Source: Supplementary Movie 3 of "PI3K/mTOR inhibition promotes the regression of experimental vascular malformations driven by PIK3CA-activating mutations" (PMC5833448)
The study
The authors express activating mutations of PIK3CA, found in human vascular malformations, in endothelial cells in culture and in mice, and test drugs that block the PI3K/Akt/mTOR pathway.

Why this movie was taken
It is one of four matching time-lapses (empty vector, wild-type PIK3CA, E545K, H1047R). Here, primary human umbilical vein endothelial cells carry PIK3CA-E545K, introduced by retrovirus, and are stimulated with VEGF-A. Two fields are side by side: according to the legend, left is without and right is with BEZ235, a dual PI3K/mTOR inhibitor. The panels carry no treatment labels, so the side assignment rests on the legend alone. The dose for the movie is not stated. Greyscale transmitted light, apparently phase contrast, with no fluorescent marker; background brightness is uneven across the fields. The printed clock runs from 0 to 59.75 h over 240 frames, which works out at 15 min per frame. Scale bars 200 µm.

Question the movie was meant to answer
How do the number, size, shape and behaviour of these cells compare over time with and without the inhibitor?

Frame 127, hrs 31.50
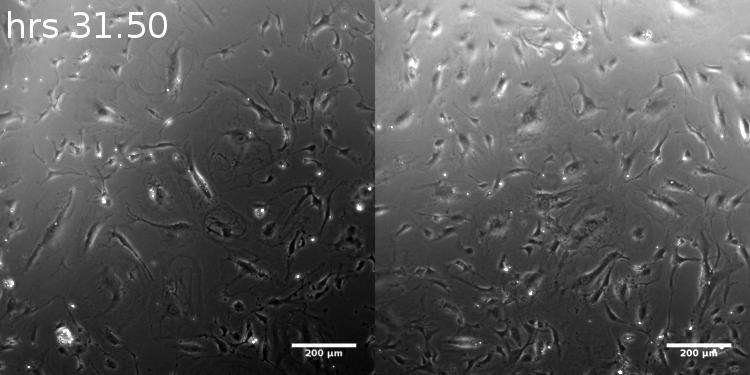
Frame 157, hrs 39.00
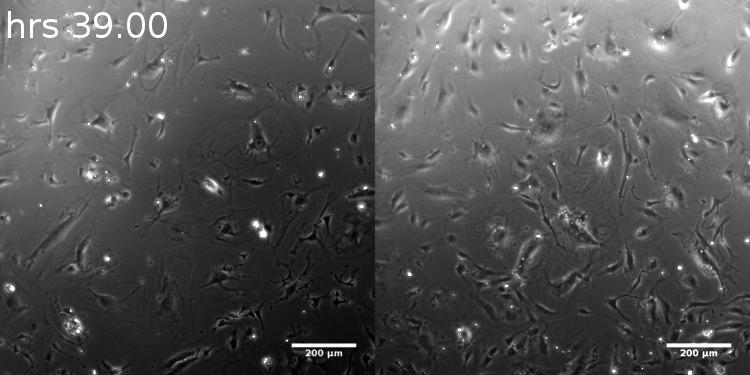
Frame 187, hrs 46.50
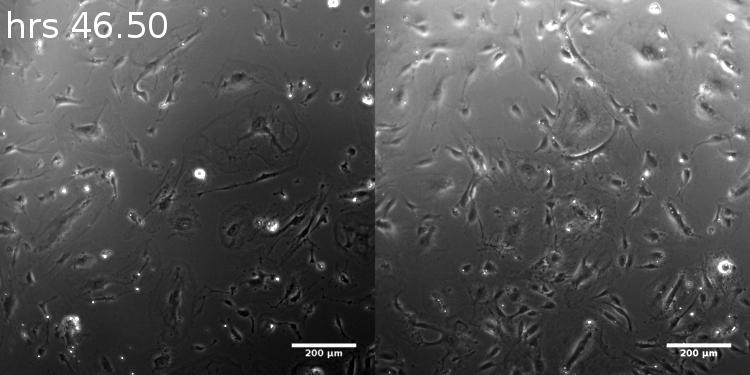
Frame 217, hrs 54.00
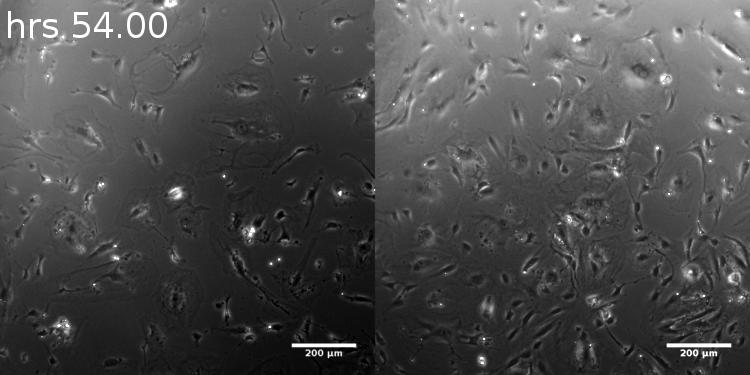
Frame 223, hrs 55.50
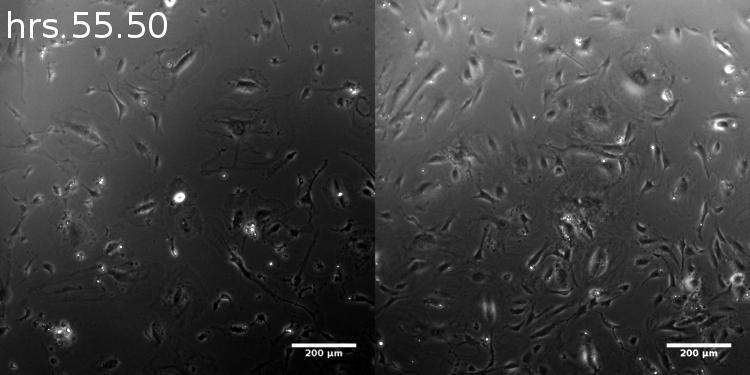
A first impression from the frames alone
One cell appears to spend about a day contracting, rounding, partly flattening and re-rounding, then respreads undivided. Seen: a granular spread cell near 29 h is a bright narrow body at 31.5 h, an oval at 37.5 h, a sphere around 46 h, striped and partly flattened at 51 to 54.5 h, and a sphere again at 55.5 h. By 58.75 h it lies flat as one speckled body. No furrow was seen. Inference: if this is one cell, it could be prolonged mitosis ending in slippage, which would make a polyploid giant, or repeated adhesion failure in a living cell. Known: oncogenic PIK3CA has been linked in other cells to tolerance of genome doubling. This offers a testable route to the unexplained giants.

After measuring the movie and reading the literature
One cell contracts, balls up twice, then flattens
One blood-vessel cell (1 of 1 followed) spent about 21 hours as a bright contracted body, balling up fully twice and growing a thin skirt back in between, then flattened with no division seen; this looks more like losing and regaining grip than a day-long failed division, but neither cause was tested.

No test of chromatin, DNA content, adhesion or death could be run: the film has no marker and ends about 1.5 h after the event. What follows is one cell.

The cell is real and continuous. It can be followed in every frame from 105 to 240, with no repeated frames and no stage jump. It contracts to a bright spindle at about 31 h and relaxes. From 36.75 to about 58 h it is again a bright body, scored in 83 of 86 frames by a separate detector. Then within about half an hour it flattens into one speckled patch with no furrow or paired daughters seen.

This is not one long rounding. For much of the time the body is an oval within a thin skirt. The skirt is drawn in at about 45 h, leaving a sphere for some 2.25 h; a new skirt forms and the body becomes a ring by 51-54 h; the skirt goes again, leaving a second sphere. Divisions in this movie show two daughters one or two frames after a short round phase.

A cell held in mitosis for a day should not rebuild a skirt, so continuous arrest is unlikely (about 5%). I favour repeated loss and recovery of grip (about 60%), which the reader offered as an alternative. The cause is inferred. The last sphere could be a failed mitosis (about 15%), with smooth outline, radial fibres and quick flattening. It could also be death (about 15%): the body swells, dims abruptly and the patch does not measurably grow. Its texture changes more than three debris-like spots, but two cell-like spots are as still as debris, so that test is weak.

The sphere is no larger than dividing cells in the field, and of 30 long-lived bright tracks I accepted this cell alone, with 3 of the other 29 viewed closely. Repeats: 0 of 3 movies. A route to giant cells is untested.

The treatment is also uncertain. The legend calls this side untreated, yet 0 of 10 short round events after frame 20 look like divisions, while the right side keeps dividing. That suggests reversed sides here (about 65%), but the left is darker, wild type fits the legend, and empty vector and H1047R are mixed.

The paper reports large multinucleate senescent cells, not this behaviour; S2 was not opened. The nearest opened study found mutant fibroblasts leave mitosis better and are not more often binucleate, which counts against slippage. Low interest.

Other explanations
1. The last sphere alone (223-232, about 2.25-2.5 h) was a mitosis that slipped or failed cytokinesis. For: smooth sphere, radial fibres, flattening in about 0.5 h into one body. Against: a similar earlier sphere returned to a bright contracted oval; no recognisable division in 10 later short events in this field. No plate could be resolved, so this is not excluded. About 15%.
2. Death by swelling and lysis. For: bright area 108 to 175 px in frames 226-233, then abrupt dimming; granular remnant; textured area does not grow (813 to 755 px), though the sphere's halo and a 25 px mask limit that measure; frame-to-frame change falls from 22 to about 10 grey levels; the paper says BEZ235 kills senescent cells. Against: change stays above background (1.5-4.4) and persistence is 0.62. About 15%.
3. One mitotic arrest from 36.75 to 58 h ending in slippage (the reader's first alternative). Against: skirt and ring stages in mid-course. About 5%.
4. Two cells, one riding on or in another. For: a sphere stays with a giant for about 20 h in H1047R left. Against: here the skirt retracts with the body and no second nucleus is seen, although resolution is poor. About 5%.

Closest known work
Nearest opened: PMC5701070 (keyword passages). Pik3ca H1047R in mouse fibroblasts gives extra centrosomes and tolerance of genome doubling; same pathway, 15-min time-lapse. Differs: with extra centrosomes, mutant cells fail to exit mitosis properly less often (6% against 35% in wild type) and binucleation does not rise, so it speaks against rather than for the slippage reading.
PMC5833448 (source, opened): large, multinucleate senescent cells; no account of this behaviour.
PMC9332840 (keyword passages): review of senescent giant cells; no matching live event in the passages returned.
Abstracts only, not tests: PMC7614879 (oncogenic Ras alters mitotic rounding and respreading), PMC5841308 (BKM120, mitotic arrest and polyploidy in lymphoma), PMC11296530 (BEZ235, G0/G1 arrest in neuroblastoma), PMC5505699 (mitotic entosis in epithelial cells).
I opened no paper documenting an adhesion cycle of this sort; that it is a known kind of behaviour rests on established knowledge. What is left as new is the time course of one cell.

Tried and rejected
Duplicates and drift: none. Identity swap at 180-182: rejected on single frames. First detector run gave no output (probably timed out); simplified rerun used. Long tracks include debris and linked neighbours, so they are not cell counts. Possible repeats in H1047R left (1-91), H1047R right (136-208) and WT right (57-143): viewed and not accepted. Liveness by frame correlation: not decisive. Textured area cannot measure respreading because of the sphere's halo. Side reversal: favoured in this movie, contradicted by wild type, mixed in empty vector and H1047R. My first draft contained a stray paper id for entosis; no such paper was read and it is removed.

